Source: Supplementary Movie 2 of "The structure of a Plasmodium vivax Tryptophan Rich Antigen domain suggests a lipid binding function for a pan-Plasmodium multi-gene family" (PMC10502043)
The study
The authors examine TRAgs, a malaria parasite protein family, and ask what one member, PVP01_0000100, does. Part of the work tests whether purified protein alters the mechanics of human reticulocytes (immature red blood cells), using flickering spectroscopy: the cell's equatorial contour is tracked in every frame, and its thermal fluctuations are used to calculate membrane tension and bending modulus.

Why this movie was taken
It is the negative-control condition. CD71+ reticulocytes were incubated for 45 min at 4 °C with 100 µg/ml Pfs25, a P. falciparum sexual-stage protein, then washed, diluted and filmed at 37 °C. Companion movies show untreated cells and cells with the PVP01_0000100 C-terminal domain. Single bright-field panel, red filter, 60X oil objective, no fluorescent marker. The description mentions contour detection, but no contour overlay is evident in the first and last frames. Recordings were made at 514 frames per s (0.8 ms exposure) for 20 s; the file has 2000 frames. No clock or scale bar is visible. The small dark round object beside the cell is not identified in the paper.

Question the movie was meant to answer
How does the outline of a reticulocyte fluctuate over time in the presence of Pfs25?

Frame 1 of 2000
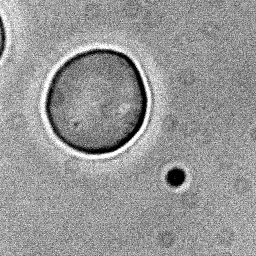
This young red cell has lost its nucleus, and its shape is held by a lipid bilayer pinned through band 3 and glycophorin complexes to an elastic spectrin-actin network. Reticulocytes still carry CD71 (transferrin receptor) and usually some leftover RNA and organelles, which they shed as they mature (PMC4220676). At 37 °C, thermal collisions bend the envelope constantly. Membrane tension mainly restrains the long-wavelength undulations and bending stiffness the short ones, so the size of the rim's fluctuations reports both. Whether ATP also drives the motion, or only keeps the membrane pliable, is disputed in other red cell work (PMC3416845). P. vivax invades reticulocytes, so a ligand that alters these mechanics could affect entry. Pfs25, a sexual-stage protein with no known role in red cell invasion, tests whether simply adding a protein does so.

The cell looks intact, with a continuous, sharply refracting rim and no spicules, blebs or internal parasite evident. Its equator is not a perfect circle: one shoulder is more sharply curved and the flank beside it flatter, as expected of a deformable membrane, although one frame cannot separate a passing undulation from a resting shape. The small dark speck and the paler spot inside may be residual organelles or surface irregularities. The compact dark body nearby sits at the same place in the field beside different cells in the companion movies, so it belongs to the optics and not to this sample.

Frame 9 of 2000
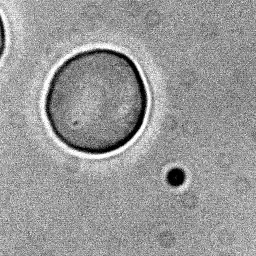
The reticulocyte's envelope is flickering: its curved shoulder eases slightly by the end of this stretch, while the side facing away from the straighter flank begins to flatten and the lower equator beyond that flank becomes a little fuller. This is what thermal bending should look like in a thin membrane anchored to spectrin and damped by the medium outside and the hemoglobin-rich cytoplasm inside. Local curvature rises in one place and falls in another with no evident change in cell size. The changes are only a few per cent of each arc's height. The underlying asymmetry survives, so it is either part of the resting shape or an undulation too slow to decay over these few distinct images.

The dark speck inside keeps its place relative to the rim, so cell rotation probably does not explain the changed curvature. The paler patch near the opposite flank becomes more diffuse, perhaps because the membrane above or below it undulates too, though image noise could contribute. So far the Pfs25-treated cell still flickers, but judging its stiffness needs many more contours.

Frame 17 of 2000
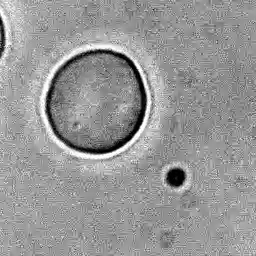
The reticulocyte keeps flickering around the same lopsided shape, and the larger movement is on the side facing away from the straighter flank. That side flattens further, down into the quarter opposite the shoulder, then rounds out again by the end of this stretch. A thermal undulation would do this: the bilayer and its spectrin network store a little elastic energy as they bend, then give it up against viscous drag from the fluids on either side. The shoulder is slightly softer than before, and the straight flank changes little. The cell neither swells nor shrinks visibly.

The shoulder has now outlasted a second small fluctuation, which makes a resting asymmetry somewhat more likely, though a slow, long-wavelength mode remains possible. The internal dark speck holds its place, again arguing against rotation. Video compression alters the internal texture here, so the earlier suggestion that the fading pale patch reflected membrane undulation should be treated as weak. The rim remains smooth and intact, with no evident injury after Pfs25 exposure.

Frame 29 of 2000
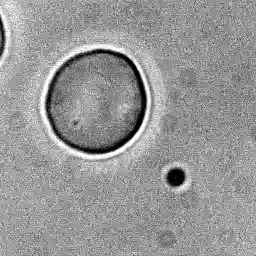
The reticulocyte's flickering is spread over its whole envelope. The shoulder eases to a rounder bend early in this stretch while the quarter opposite it, low on the far side, flattens again; by the end that quarter has filled back out and the rest of the far side is slightly rounder than usual. The motion is therefore not confined to one weak spot. Several thermal modes of different wavelength are probably superimposed, with small inward displacements balanced elsewhere because the cytoplasm's volume is nearly fixed over so short a time. The quick return makes a lasting local rearrangement of the skeleton less likely.

The shoulder softens but persists while the rest of the contour changes, which again favours a resting asymmetry. The dark speck stays near its former place, so the cell has not turned appreciably. The pale patch is visible again, so its earlier fading was not lasting and says little about the membrane. The rim remains continuous, and the Pfs25-treated envelope is still able to bend.

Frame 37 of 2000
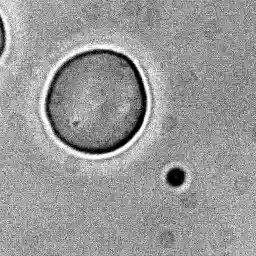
The reticulocyte's envelope passes through a quiet moment, lying close to its average shape. The far side, slightly rounder than usual at the start, settles back to its ordinary course, and the quarter opposite the shoulder stays where it had recovered. Elastic restoring forces explain this: the bent bilayer and the sheared spectrin network pull the membrane back toward its resting contour, slowed by the fluids on both sides. Such returns fit passing undulations better than skeletal rearrangement. They do not separate thermal from ATP-dependent forcing, since both can produce reversible bends, and the uncertain playback timing prevents a reliable relaxation time.

The shoulder sharpens slightly, then softens, but does not disappear, further supporting a resting asymmetry. The internal speck stays in place and cell size looks unchanged, so neither rotation nor swelling accounts for these small changes. After Pfs25, this envelope both yields and recovers.

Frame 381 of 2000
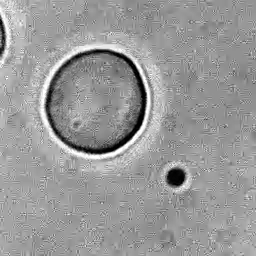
The reticulocyte is still fluctuating around the same mean shape, with its diameter unchanged to about 0.1%, but slower undulations are now evident. Near frame 213 the shoulder tightens and the lower equator beyond its flank straightens together; both then return. Through much of this stretch, the membrane on the straight-flank side lies slightly inward, by about 0.5% of the cell's radius. The asymmetric shoulder outlasts all this, making a single slow undulation less likely as its cause and a resting asymmetry, probably set by the spectrin skeleton or by how the cell settled, more likely.

The shoulder region remains pliable. In the last few images it bends tightly beside a straighter flank, then relaxes into a rounder arc, so the membrane fluctuates about a biased shape rather than being fixed in it. The inner speck keeps its place near the rim, again arguing against rotation. It now looks paler and more ring-like, perhaps from a small change in height, though compression could contribute.

Contour spectroscopy depends on such a steady average, and the Pfs25-treated cell shows no progressive stiffening or softening by eye. Only the computed spectrum could reveal a subtle difference from untreated cells.

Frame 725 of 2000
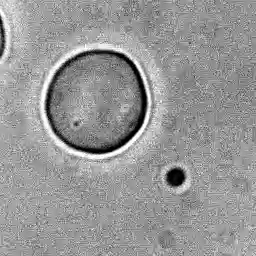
The reticulocyte keeps the same size and lopsided resting shape, so neither its volume nor its membrane-skeleton balance has drifted visibly. Around frame 600 the flank beside the shoulder becomes straighter than at any earlier time while the shoulder tightens, and both later ease back toward average. The equator on the other side of the top flattens near frame 705 and recovers within a few images. By the end, the side facing away from the straight flank bulges instead, more than it has before. These exchanges probably reflect long-wavelength bending modes superimposed on a resting bias in the spectrin network, not new stiffening.

The inner speck is compact and dark again in the same place, so its earlier paling was temporary, perhaps a small height change or compression, and not loss of an organelle. Its fixed position still argues against rotation. The intact, smooth rim shows no delayed damage or progressive deformation in the presence of Pfs25, although small changes in tension or bending modulus cannot be judged by eye.

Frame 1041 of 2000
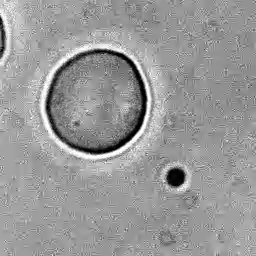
The reticulocyte holds its size and lopsided average shape, with flickering still redistributing curvature around its equator. The shoulder is tighter than average near frame 900 and eases afterwards. The flank just beyond the top flattens near frame 940, rounds out by about 985, then flattens more clearly at the end of this stretch, leaving a blunt bend where it meets the side. The same region has flattened and recovered before, so this is probably another long-wavelength undulation, although its latest recovery is not yet visible. The flank below the shoulder stays flatter than a circle throughout, again suggesting a resting bias in the membrane skeleton.

The internal speck stays in place but fades to roughly half its usual contrast near frame 1030 before partly darkening again, perhaps as it or the cell surface shifts slightly in height. The neighbouring cell holds its position to within a small fraction of a cell width. Steady flow or cell rotation is therefore an unlikely cause of the bending, leaving thermal forces, perhaps with an ATP-dependent contribution. By eye, the envelope shows no progressive loss of flexibility after Pfs25 exposure; whether its tension or bending modulus matches untreated cells remains a question for the spectra.

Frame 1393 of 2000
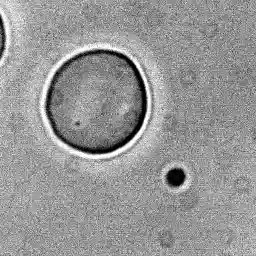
The reticulocyte is still flickering around the same lopsided average, with no visible drift in size. The flank beyond the top, left flattened in the last note, stays flat for a little longer, rounds out by about frame 1150, then continues to vary; in the last few images it is fuller and then slightly straighter again. That recovery supports a reversible undulation over a lasting skeletal rearrangement, although the late change is small. From about frame 1300 the shoulder softens and the flank beside it becomes rounder than usual, yet both remain recognisable. The resting bias therefore survives, probably in the spectrin network or in how the cell sits, while the membrane there stays flexible.

The dark speck stays in place, so rotation remains unlikely. A faint, rounded darker patch near the rim away from the straight flank lies at the same field position in the companion movies, outside their cells, so it is a shadow in the optics and not an organelle. The cell's own rim remains smooth and intact, so Pfs25 exposure has produced no visible progressive deformation in this cell. Tension and bending modulus still have to come from the measured spectrum.

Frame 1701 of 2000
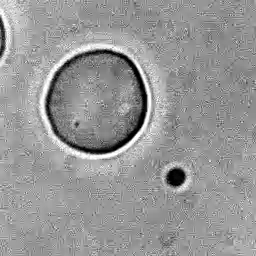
The reticulocyte remains in the same mechanical state: its size is unchanged, and its envelope still flickers around the lopsided average. The shoulder region makes a slow excursion first, with its bend softest near frame 1421 and the flank below it rounder near 1473 than at any earlier time. By about 1650 the flank is straighter and the shoulder tighter again. Even at its roundest, that flank stays flatter than a circle would be, as expected if undulations keep being pulled back toward the same resting shape. At the end, the lower equator beyond the flank, fuller for much of this stretch, looks a little straighter, but this is too small and brief to call a new deformation.

This persistence matters for the measurement. Flicker analysis generally treats departures from the average contour as fluctuations, so a resting bias in the spectrin network, or in how the cell sits, should largely drop out. The internal speck stays in place, again arguing against rotation, which would make that bias look like membrane motion. The rim shows no late damage after Pfs25 exposure.

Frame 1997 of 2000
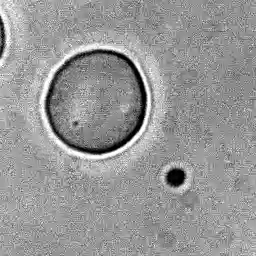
The reticulocyte ends the recording still flickering reversibly around its lopsided resting shape. The shoulder tightens near frame 1981, while the envelope on the other side of the top is flatter; then the shoulder relaxes, the flank beside it becomes rounder, and the upper flank fills out in the last image. The lower equator beyond the straight flank, full again by 1981, straightens briefly at 1993 and recovers by the end. Curvature is probably being traded among long-wavelength modes while the spectrin network and bilayer pull the contour back toward the same average. Cell size is unchanged to about 0.1% and the inner speck stays within about 1% of the cell's diameter of its usual position, leaving no sign of swelling or rotation.

Pfs25 was added and washed away before filming, so the absence of progressive change shows a stable, intact cell but cannot exclude an effect already established. Whether Pfs25 is mechanically inert depends on comparing fluctuation spectra with untreated cells, across many reticulocytes.

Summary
A reticulocyte's lipid bilayer is anchored to an elastic spectrin-actin network. Thermal collisions bend this envelope, elasticity restores it, and fluid on both sides damps the motion; whether ATP drives flicker or only keeps the membrane pliable is disputed (PMC3416845). Clock times are uncertain, so I give frame numbers. The cell began intact and lopsided, with one tight shoulder beside a flatter flank (frame 1). The side facing away from that flank flattened at frame 13 and recovered by 17; the shoulder softened at 21. Slower excursions followed: the shoulder tightened near 213, the flank beside it straightened near 600, the far side bulged near 725, and the flank beyond the top flattened near 1041 and rounded by about 1150. The shoulder was softest near 1421, and the flank beside it roundest near 1473. At the end the shoulder tightened (1981) and relaxed as the flank beyond the top filled out (1997). The same average shape persisted, without rim damage, rotation beyond about half a degree, or a change in diameter beyond about 0.1%. This cell and its neighbour shifted together by well under 1% of a cell width, too little and too uniform to explain the shape changes. The dark body beside the cell lies at the same place in all three movies, so it belongs to the optics.

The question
With Pfs25, the reticulocyte's outline makes small, reversible bends around a steady, lopsided average. After image noise and whole-cell motion are removed, the rim moves by about 0.3% of the radius (root mean square). The longest-wavelength shape mode is largest, about 0.17%, and shorter ones are progressively smaller, as expected of an elastic membrane; noise alone gave no such decline. The motion is nearly equal all around the equator, and its size is the same from start to finish, so the cell neither stiffens nor softens while filmed. The movie answers the question partly. It shows that the envelope fluctuates and how the motion falls with wavelength, but with no scale or reliable clock it does not give membrane tension, bending modulus or decay times. Pfs25 was washed away before filming, so an effect already established cannot be excluded. Whether it is mechanically inert requires spectra from many treated and untreated cells.

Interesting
First, the lopsided shape lasts from frame 1 to 1997. The flank below the shoulder, and more mildly the one beyond the top, are flatter than a circle on average. This could reflect uneven spectrin anchorage in an immature skeleton, or contact with the coverslip. I am confident it persists, but not of its cause. Filming cells before and after gentle reorientation, then staining spectrin and band 3, would separate these.

Second, no part of the equator is clearly softer: fluctuation size varies by only about a tenth either way around the cell, even at the tight shoulder. The bias in resting shape therefore does not come with an obvious local change in stiffness. My confidence is moderate, because video compression could add motion at the rim. Repeating the map on uncompressed recordings, with and without ATP depletion, would test for local or active contributions.

Third, the internal speck wanders with a spread of about 0.5% of the cell's diameter, well above tracking noise, and fades to about half its contrast near frame 1030. It may be a residual organelle held near the membrane, or a surface pit. Its confinement is clear; its identity is a guess. Particle tracking with mitochondrial, lysosomal or RNA dyes, plus focal stacks, could identify it.

